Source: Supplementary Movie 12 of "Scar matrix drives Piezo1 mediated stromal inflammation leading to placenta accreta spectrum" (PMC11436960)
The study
The authors culture human endometrial stromal fibroblasts, decidualized with hormone and cAMP analogues (dESFs), on substrates mimicking uterine scar or normal endometrium, and test how these cells affect invasion by extravillous trophoblasts (EVTs), the fetal cells that enter the uterine wall.

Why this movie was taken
It tests the role in the fibroblasts of MAFG, which encodes a small Maf transcription factor. Left panel: EVT spheroid with dESFs given scrambled control guide RNA. Right: EVT spheroid with dESFs silenced for MAFG by CRISPR/Cas9 ("MAFG KD"; the label "ETVs" is probably a typo for EVTs). In this assay spheroids are seeded on a dESF monolayer on a nanopatterned, scar-mimicking substrate. Green marks the labelled spheroid; the dye is not stated, and the small green spots elsewhere are not identified. The white line appears to be the spheroid outline used to measure area. The EVTs are probably primary cells, but the text cites this movie beside a different migration assay, so this is unsure. Printed clock 0 to 20 h, 11 frames, about 2 h apart. No scale bar.

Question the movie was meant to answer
Does silencing MAFG in the fibroblasts change how the trophoblast spheroid spreads over time, and if so how?

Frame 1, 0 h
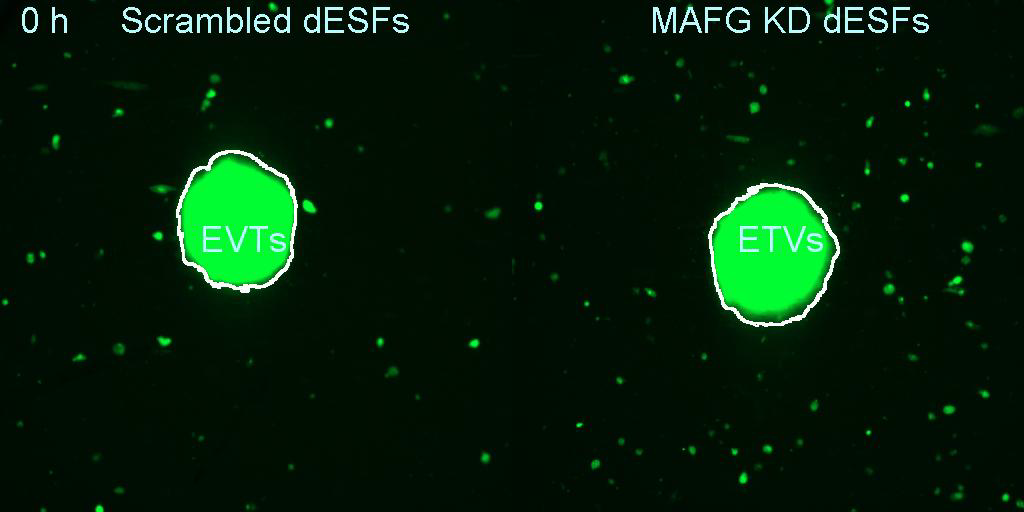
Extravillous trophoblasts are fetal cells that leave the placenta and invade the decidua, the uterine lining whose stromal fibroblasts have been transformed by progesterone and cAMP signalling. The decidual fibroblasts help set how far they get, since a trophoblast cluster can spread only by loosening its own cell-cell contacts, gripping the fibroblasts and matrix, and displacing or crawling between them. Here a labelled EVT spheroid sits on an unlabelled, and so unseen, dESF monolayer on a scar-mimicking substrate. Only the fibroblasts were edited, so any difference in spreading should arise from them, through their secreted signals, matrix, or mechanical resistance. MAFG lacks a transactivation domain of its own and, in other cells, represses genes as a homodimer or, paired with partners such as NRF2, activates them; its silencing could therefore shift many fibroblast genes at once.

At 0 h both spheroids are still compact, rounded and of similar size, the one on MAFG-silenced dESFs perhaps slightly larger, so growth should be judged against each one's own start. Neither extends clear protrusions or an invading sheet, suggesting that cohesion still dominates over spreading. The saturated label hides individual cells inside. The scattered labelled spots, already present on both monolayers, may be loose EVTs or debris, and cannot be counted as emigrants.

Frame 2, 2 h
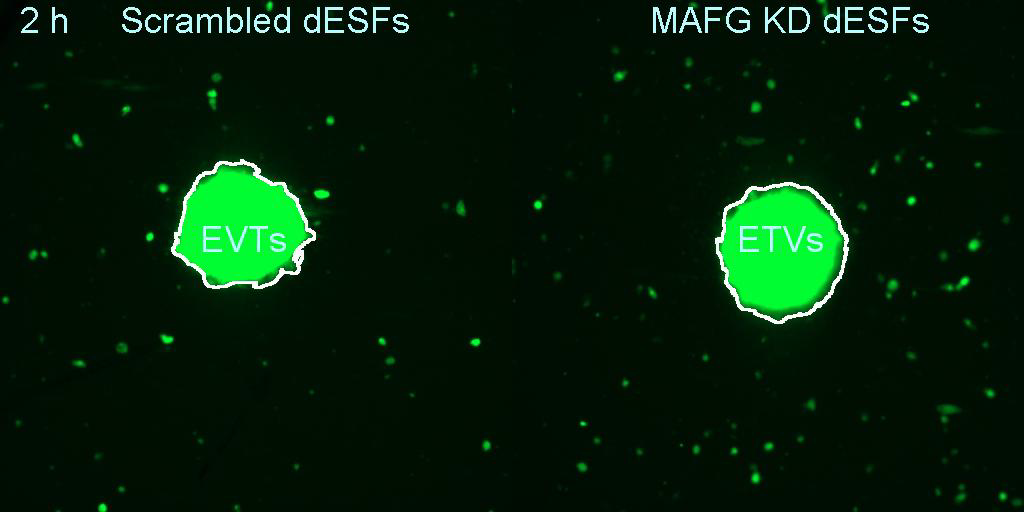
The EVTs on control dESFs are starting to engage the layer beneath them. Their smooth, rounded cluster has become angular, with short pointed corners and a ragged margin on one side, and it has broadened along one axis while shortening along the other. The area inside the outline has changed little, so this is remodelling of the edge more than net spreading. Probably the peripheral EVTs have formed adhesions and are pulling outward at a few sites, loosening the tension that keeps a cohesive cluster round; uneven pulling by the fibroblasts beneath could deform it too.

The spheroid on MAFG-silenced dESFs stays rounded and about the same size, with only minor changes along its margin and a slight displacement as a whole. Its EVTs may be slower to grip or loosen on these fibroblasts, but one spheroid over one interval cannot separate a MAFG effect from a difference in how firmly each cluster first settled.

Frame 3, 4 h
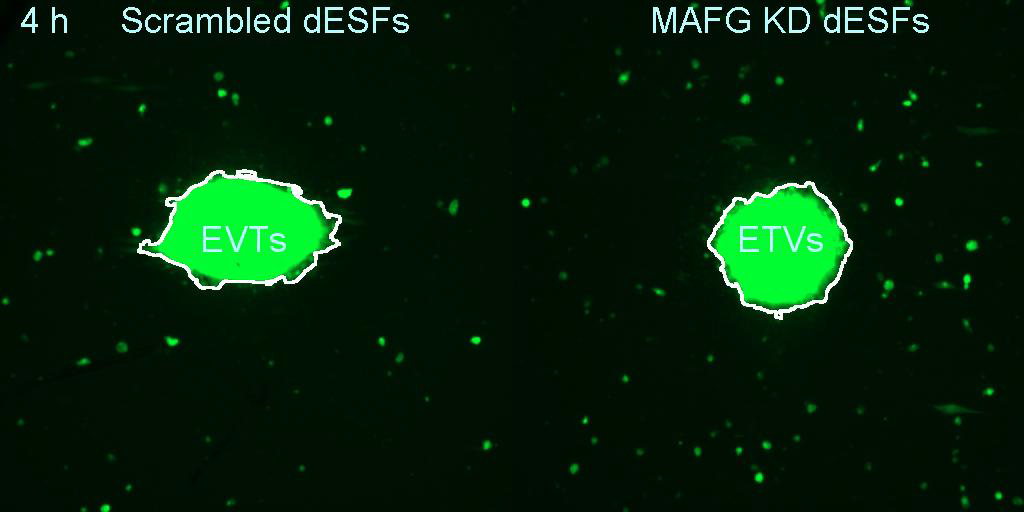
The EVTs on control dESFs have begun to spread outward, and mostly along one axis. Their cluster has lengthened by roughly two-fifths into a spindle while narrowing only slightly, so the enclosed area has now grown modestly, beyond the edge remodelling seen at 2 h. One end is drawn into a narrow tip and the other is ragged, with a dimmer, probably thinner fringe of cells ahead of the bright body. EVTs at the two poles are probably gaining traction and drawing the cohesive mass after them. Faint labelled streaks nearby lie along the same axis, so aligned fibroblasts or substrate may be guiding this, as aligned collagen does for other invading cells.

On MAFG-silenced dESFs, the EVT margin has become more scalloped and the cluster slightly wider, but it remains round with little net gain. These EVTs seem to probe the layer without sustained polar extension. Slower attachment of this one spheroid remains possible.

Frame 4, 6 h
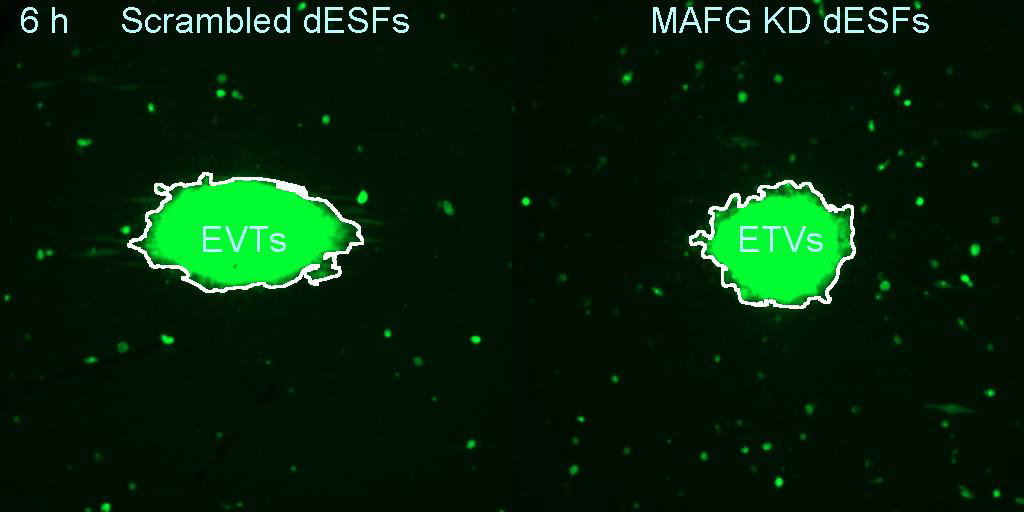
The EVTs on control dESFs keep advancing along the same axis, still from both poles. Their cluster lengthens by roughly another sixth while its width holds, and its area grows by about 22%, so this is net spreading, not just a rounder mass being squeezed. Dimmer, fringed cell layers lie ahead of the bright body at each end, and fine parallel streaks reach beyond the outline there. These are probably thin EVT protrusions, or labelled material drawn along aligned fibroblasts or substrate, which would suit leader cells pulling the cohesive core behind them.

On MAFG-silenced dESFs, the EVTs take a first, small step along the same axis. Their outline lengthens by about 14%, much of it in one small polar projection, and shortens across it, while a dim, ragged fringe appears around a core that has not grown. Area rises only about 8%. This resembles the control's first reshaping at 2 h, favouring later or weaker spreading over none. Faint streaks run along the same axis here too, so an alignment cue alone probably does not explain the difference.

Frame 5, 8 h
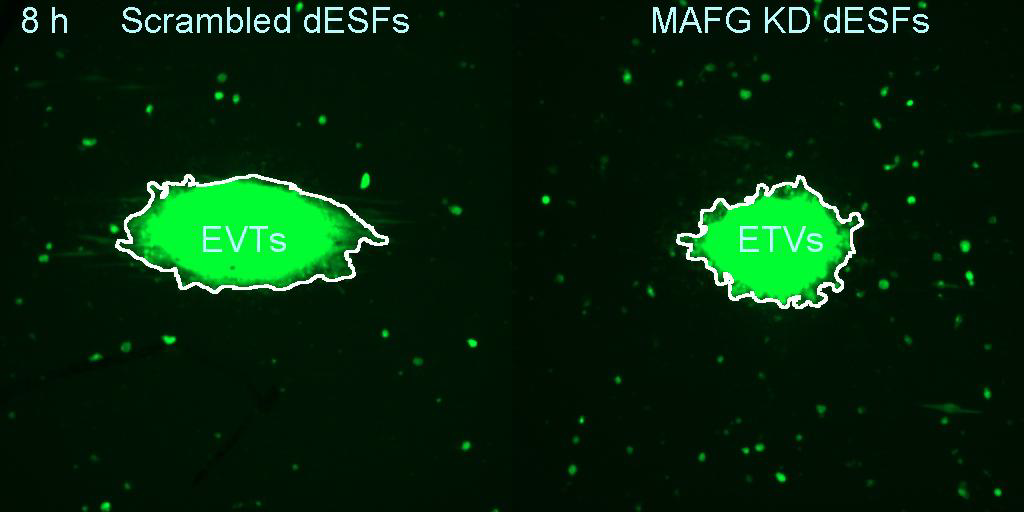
The EVTs on control dESFs are still spreading from both poles, and the gain now lies in the margin. The outlined cluster lengthens by about 15% at unchanged width and gains about 13% in area, while its saturated core hardly grows. A dim, granular apron widens at each end, and near one pole a small lobe that was almost pinched off at 6 h has merged into it. EVTs are probably moving out of the mound in a thin, still connected layer, with cells behind filling the gaps between leading projections.

On MAFG-silenced dESFs, the EVTs continue to elongate along the same axis. Their cluster lengthens by a similar fraction, its core turns from round to slightly lens-shaped, and short projections multiply around the edge. Yet the covered area rises only about 5%, because much of the new length is in narrow projections. Spreading is thus under way rather than abolished, but it is not simply repeating the control's early elongation later: the control gained over 20% in area per interval at that stage. These EVTs probably extend leaders without many cells following.

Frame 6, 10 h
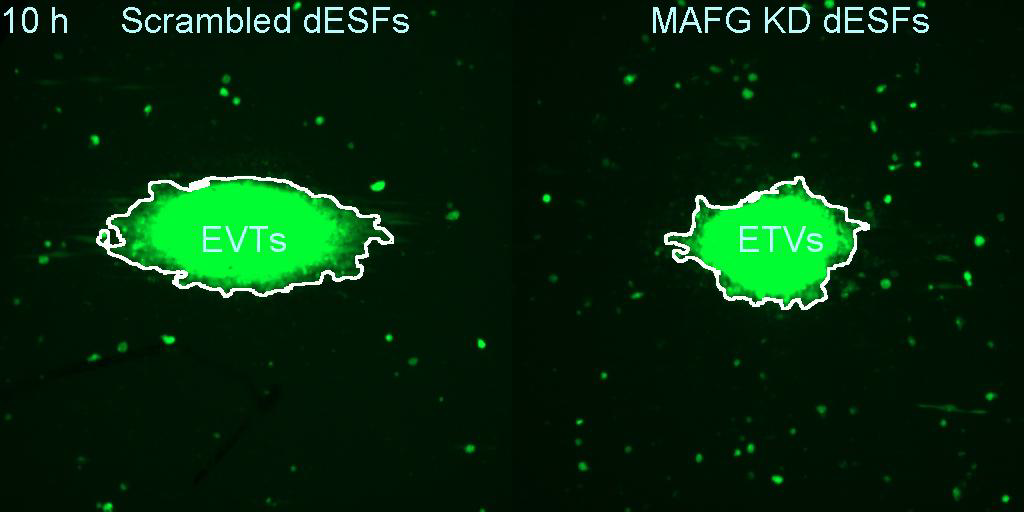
The EVTs on control dESFs are still spreading, a little more slowly. Their outline lengthens by about 9% at nearly constant width and gains about 11% in area, and part of the length comes from one polar tip where the outline now takes in a small labelled spot that lay just outside it at 8 h. The saturated core hardly changes, while the apron at both poles broadens and shows brighter grains, probably single EVTs or small groups in a thinner layer. This fits cells leaving the mound's edge rather than the whole mound stretching.

On MAFG-silenced dESFs, the EVTs lengthen by a similar fraction, about 10%, along the same axis. The gain is mostly narrow polar prongs around a little-changed core, while some short projections have merged into broader lobes. Area rises only about 4%, so matching the control in proportional length does not mean matching it in ground covered, and the control now covers about half as much again. A late start alone therefore fits poorly so far: few EVTs fill the space behind these prongs. Whether they will form a broad apron is still open.

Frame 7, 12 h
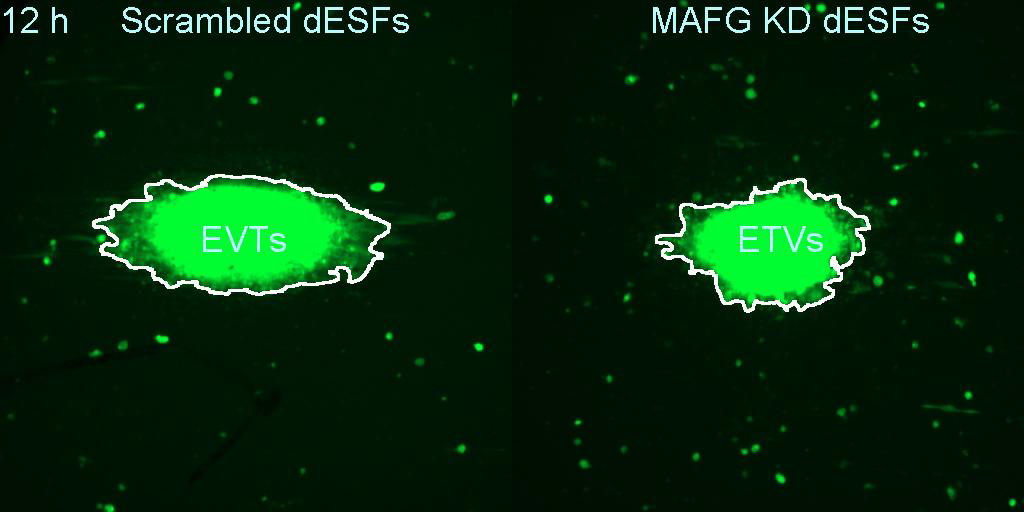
The EVTs on control dESFs have almost stopped lengthening, and the outline's length and width are nearly unchanged since 10 h, though area still rises about 5%. What changes is the tips: the narrow point at one pole becomes a blunter front, and the notched margin at the other fills into a wedge of dim, granular cells. Probably followers are closing the gaps behind stalled leaders, so the thin layer consolidates rather than advances.

On MAFG-silenced dESFs, the EVTs make their largest gain in area so far, about 11%, and for the first time cover more new ground than the control's. The outline lengthens by only about 5%, almost all at one pole. There the shoulder beside the forked prong moves outward, and at the opposite pole the margin catches up with the earlier thin tip, giving a broader, grainy fringe. EVTs are thus filling in behind these prongs, the step left open at 10 h. So the late phase of spreading is not blocked, but the apron remains narrower and the cluster much shorter than the control's. One interval cannot show whether the control's slowing is a plateau or a pause.

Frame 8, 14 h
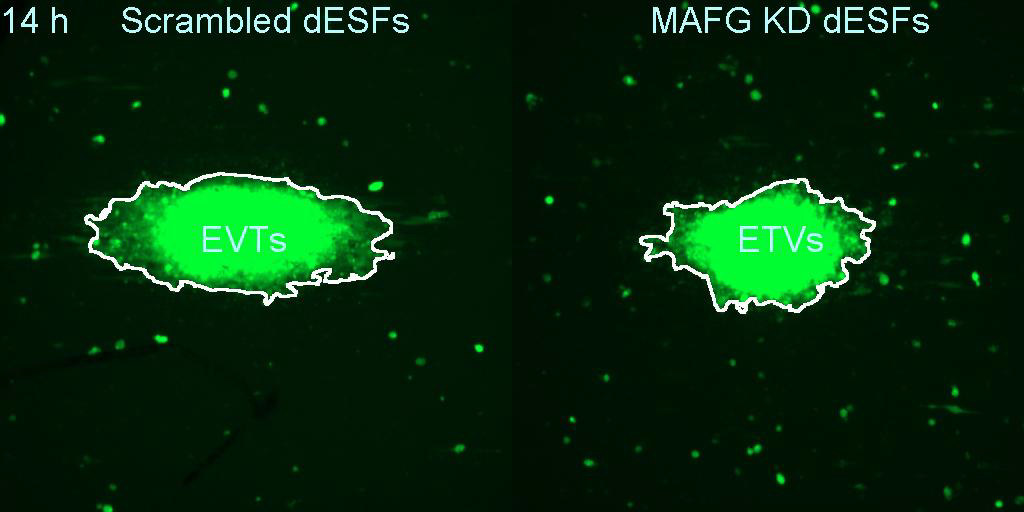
The EVTs on MAFG-silenced dESFs keep up the filling and spreading that began at 12 h. Their cluster lengthens by roughly a tenth at nearly constant width, again mainly at the pole with the forked prong, where prong and shoulder advance together, and area rises a further tenth. A deep notch on the opposite flank has partly filled, and the rim of the bright core is breaking into grains that grade into the fringe. EVTs are probably loosening from the mound and moving out behind the leading cells, so a true apron is forming here, hours after the control's.

On control dESFs, the EVTs gain only about 4% in length, but area rises nearly 8% as the poles broaden and the apron becomes more densely speckled. Spreading has therefore not stopped, and cells are probably still feeding the thin layer behind a slow front. In absolute terms both clusters cover about the same new ground, so the silenced one gains faster only in proportion to its smaller size. The control cluster remains about 30% longer.

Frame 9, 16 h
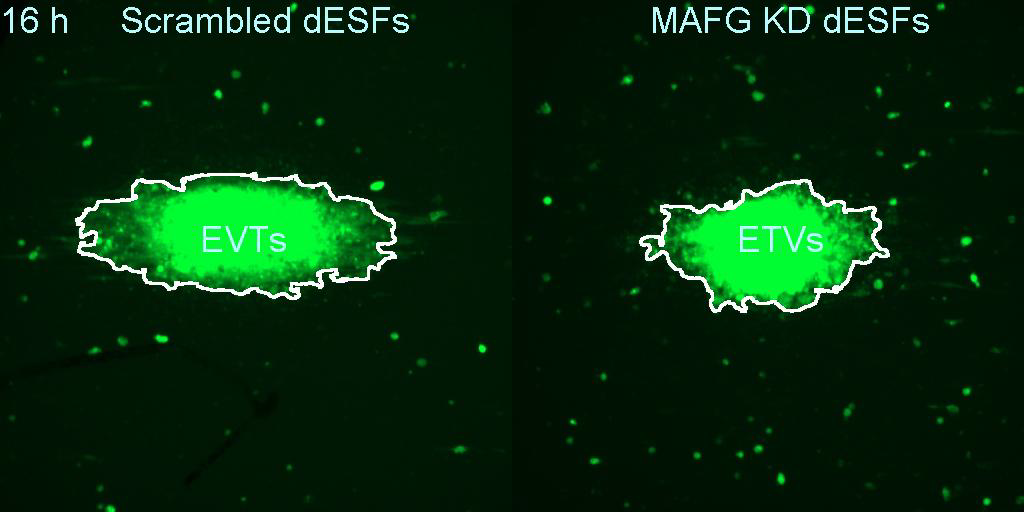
The EVTs on both monolayers are still spreading slowly, and the bright mounds now appear to be feeding the thin layer around them. On control dESFs, the cluster lengthens by about 4%, mostly at one pole, where the blunt front edges forward and the shoulder behind it fills out, and area rises about 7%. The saturated core shrinks and its ends break into grains that grade into the apron. This fits EVTs leaving the mound for the thin layer, though slight dye fading could also shrink the core. The control's front thus creeps while its layer steadily widens.

On MAFG-silenced dESFs, the EVTs lengthen by about 6%, now at the pole opposite the forked prong, which itself has stalled. Their core rim also erodes into grains, and the flank behind the prong fills slightly. Area rises about 5%, half the previous gain in proportion, so the catch-up of 12–14 h has faded: the control cluster remains nearly 30% longer. Silencing MAFG may therefore limit spreading beyond a simple delay, but one pair of spheroids cannot settle this.

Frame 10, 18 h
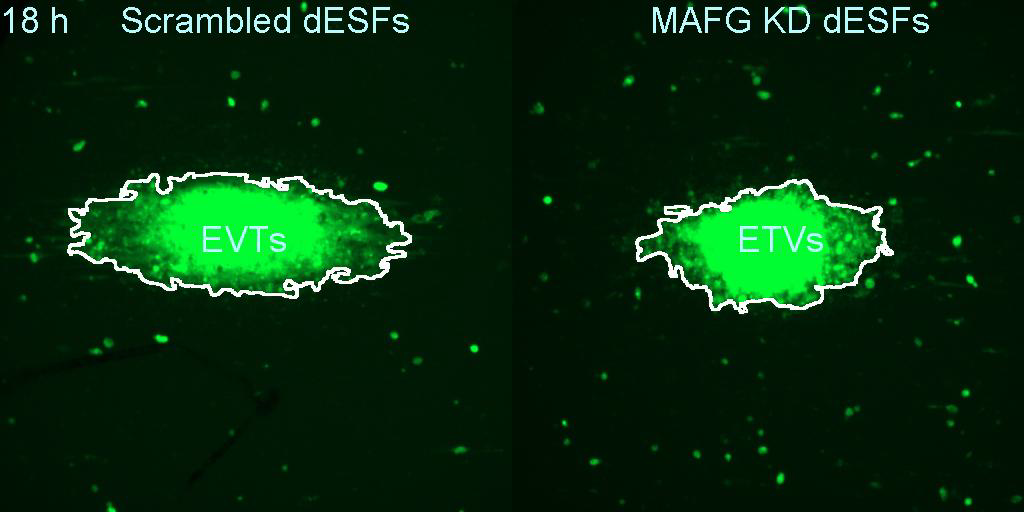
The EVTs on both monolayers are still covering new ground, and at a similar proportional pace. On control dESFs the outline lengthens by about 7% at unchanged width, with both poles advancing and one gaining more, partly through narrow points. Area, however, rises only about 5%, slightly less than in the two intervals before, so the front has not truly picked up speed. Small dark gaps open in the bright mound, and its ends grade further into the speckled apron. EVTs are probably still loosening from the mound and supplying the thin layer, although dye fading could also help reveal the gaps.

On MAFG-silenced dESFs, the EVTs gain about 3% in length, split between the poles, and about 4% in area, and the forked prong thickens into a blunter wedge. At the other pole the core retreats, leaving distinct rounded grains, probably single EVTs or small groups, behind a front that barely moves. Loosening is thus clearly under way here too. The control is about a third longer, a gap in ground covered that was set largely before 10 h and that is neither closing nor clearly widening now.

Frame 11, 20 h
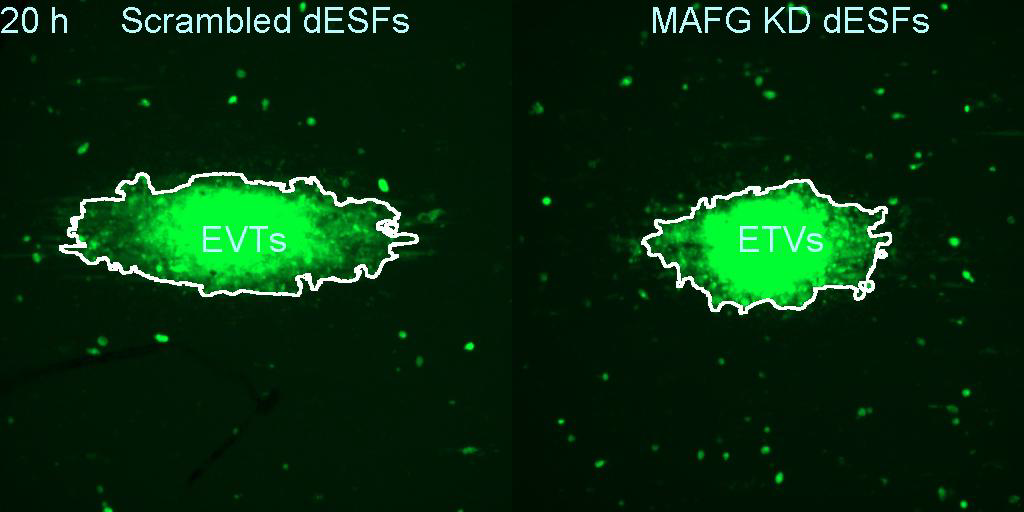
The EVTs on both monolayers end the movie loosening and probing outward without clear advance. The control outline is about 4% longer, but only through thin polar spikes: its broad front does not advance and its area is unchanged within error. Its bright mound keeps eroding into the speckled apron, probably as EVTs move into the thinner layer, though dye fading may contribute.

On silenced dESFs, the cluster shortens by about 3%, yet its area rises about 2%, both close to the outline's uncertainty. The forked prong becomes a single grainy wedge with a slightly withdrawn tip, and the core beside it breaks up. Stalling while the core loosens is thus common to both layers and not a mark of MAFG loss.

The control is now over 40% longer and covers about 40% more area. That gap was already there at 10 h, and since then both clusters have gained about the same absolute area. The silenced one's fastest interval reached only about half the control's fastest, so delay explains only part of the difference. In this pair, MAFG silencing accompanies later and weaker spreading along the same axis. MAFG-dependent fibroblast signals, matrix or compliance may promote invasion, but this movie cannot distinguish them, and replicates are needed.

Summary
EVTs spread by loosening from a cohesive spheroid, gripping the fibroblast layer and sending cells outward in a thinner sheet. Only the unlabelled dESFs were edited. At 0 h both spheroids are compact. On control dESFs, the EVTs reshape their edge by 2 h and elongate strongly at 4–6 h, and by 8–10 h they form a granular apron at both poles. Spreading then continues at a lower rate until 18 h and ends as thin polar spikes with no gain in area. On MAFG-silenced dESFs, the EVTs stay round until 4 h, push out mostly narrow projections at 6–10 h, fill in behind them fastest at 12–14 h, then slow and nearly stop by 20 h.

The control cluster ends about three times its starting length, the other about 1.9 times, while neither widens across that axis. Both bright mounds become grainy, so loosening occurs on both layers. Probably traction by polar EVTs drives elongation and followers fill in behind them.

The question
The movie answers partly. On MAFG-silenced dESFs, this EVT spheroid spreads later, more slowly at first and less far, but along the same axis. Outlined area grows about 2.3-fold on control dESFs and 1.6-fold on silenced ones. Essentially all of this gap arises before 10 h, when the areas stand at 1.8 and 1.14 times their starts. From 10 to 20 h both gain about the same absolute area. Onset differs by only about 2 h, and the silenced cluster's fastest gain is about half the control's, so a delayed start alone does not explain the difference. Another scrambled-control spheroid, in the paper's PIEZO1-silencing movie, starts about 2 h later than this one yet reaches 1.6-fold at 10 h and 2.1-fold at 20 h. The lag itself is therefore within control variation, whereas the weak spreading at 6–10 h is not, judged against two controls. This suggests that fibroblast MAFG supports EVT spreading, but one silenced spheroid cannot establish causation or identify the mechanism. In related work, decidualization lowers trophoblast invasion through more matrix and actomyosin force in the fibroblasts [PMC12373941], so both are candidates.

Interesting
First, EVTs lengthen along one shared axis in both conditions, faint streaks parallel it, and the scattered labelled spots also move along it, with about four in five of their larger steps mainly in that direction on both sides. Aligned fibroblasts or substrate probably guide them all, as aligned collagen makes leader cells protrude and clusters elongate elsewhere [PMC10760762], and MAFG loss spares this directionality. The shared axis is clear, its cause only likely. Rotated or unpatterned substrates, with labelled fibroblasts, would test it.

Second, the control's saturated mound loses about two-fifths of its area after 8 h, the silenced one only about an eighth from its later peak. Isolated spots dim by roughly a tenth on both sides, so fading alone does not explain the contrast. The silenced layer may draw fewer EVTs out of the mound, by less traction or more resistance. Confidence is moderate, since saturation hides the mound's true thickness. Nuclear tracking in EVTs and traction or stiffness measurements on dESFs would help.

Third, a labelled spot beside the control spheroid shifts outward along the axis from 0 to 10 h, then nearly stops as spreading slows. It could be a migrating EVT, or material carried by a displaced monolayer. Confidence is low, because other spots also move. Two-colour imaging at short intervals would distinguish these.

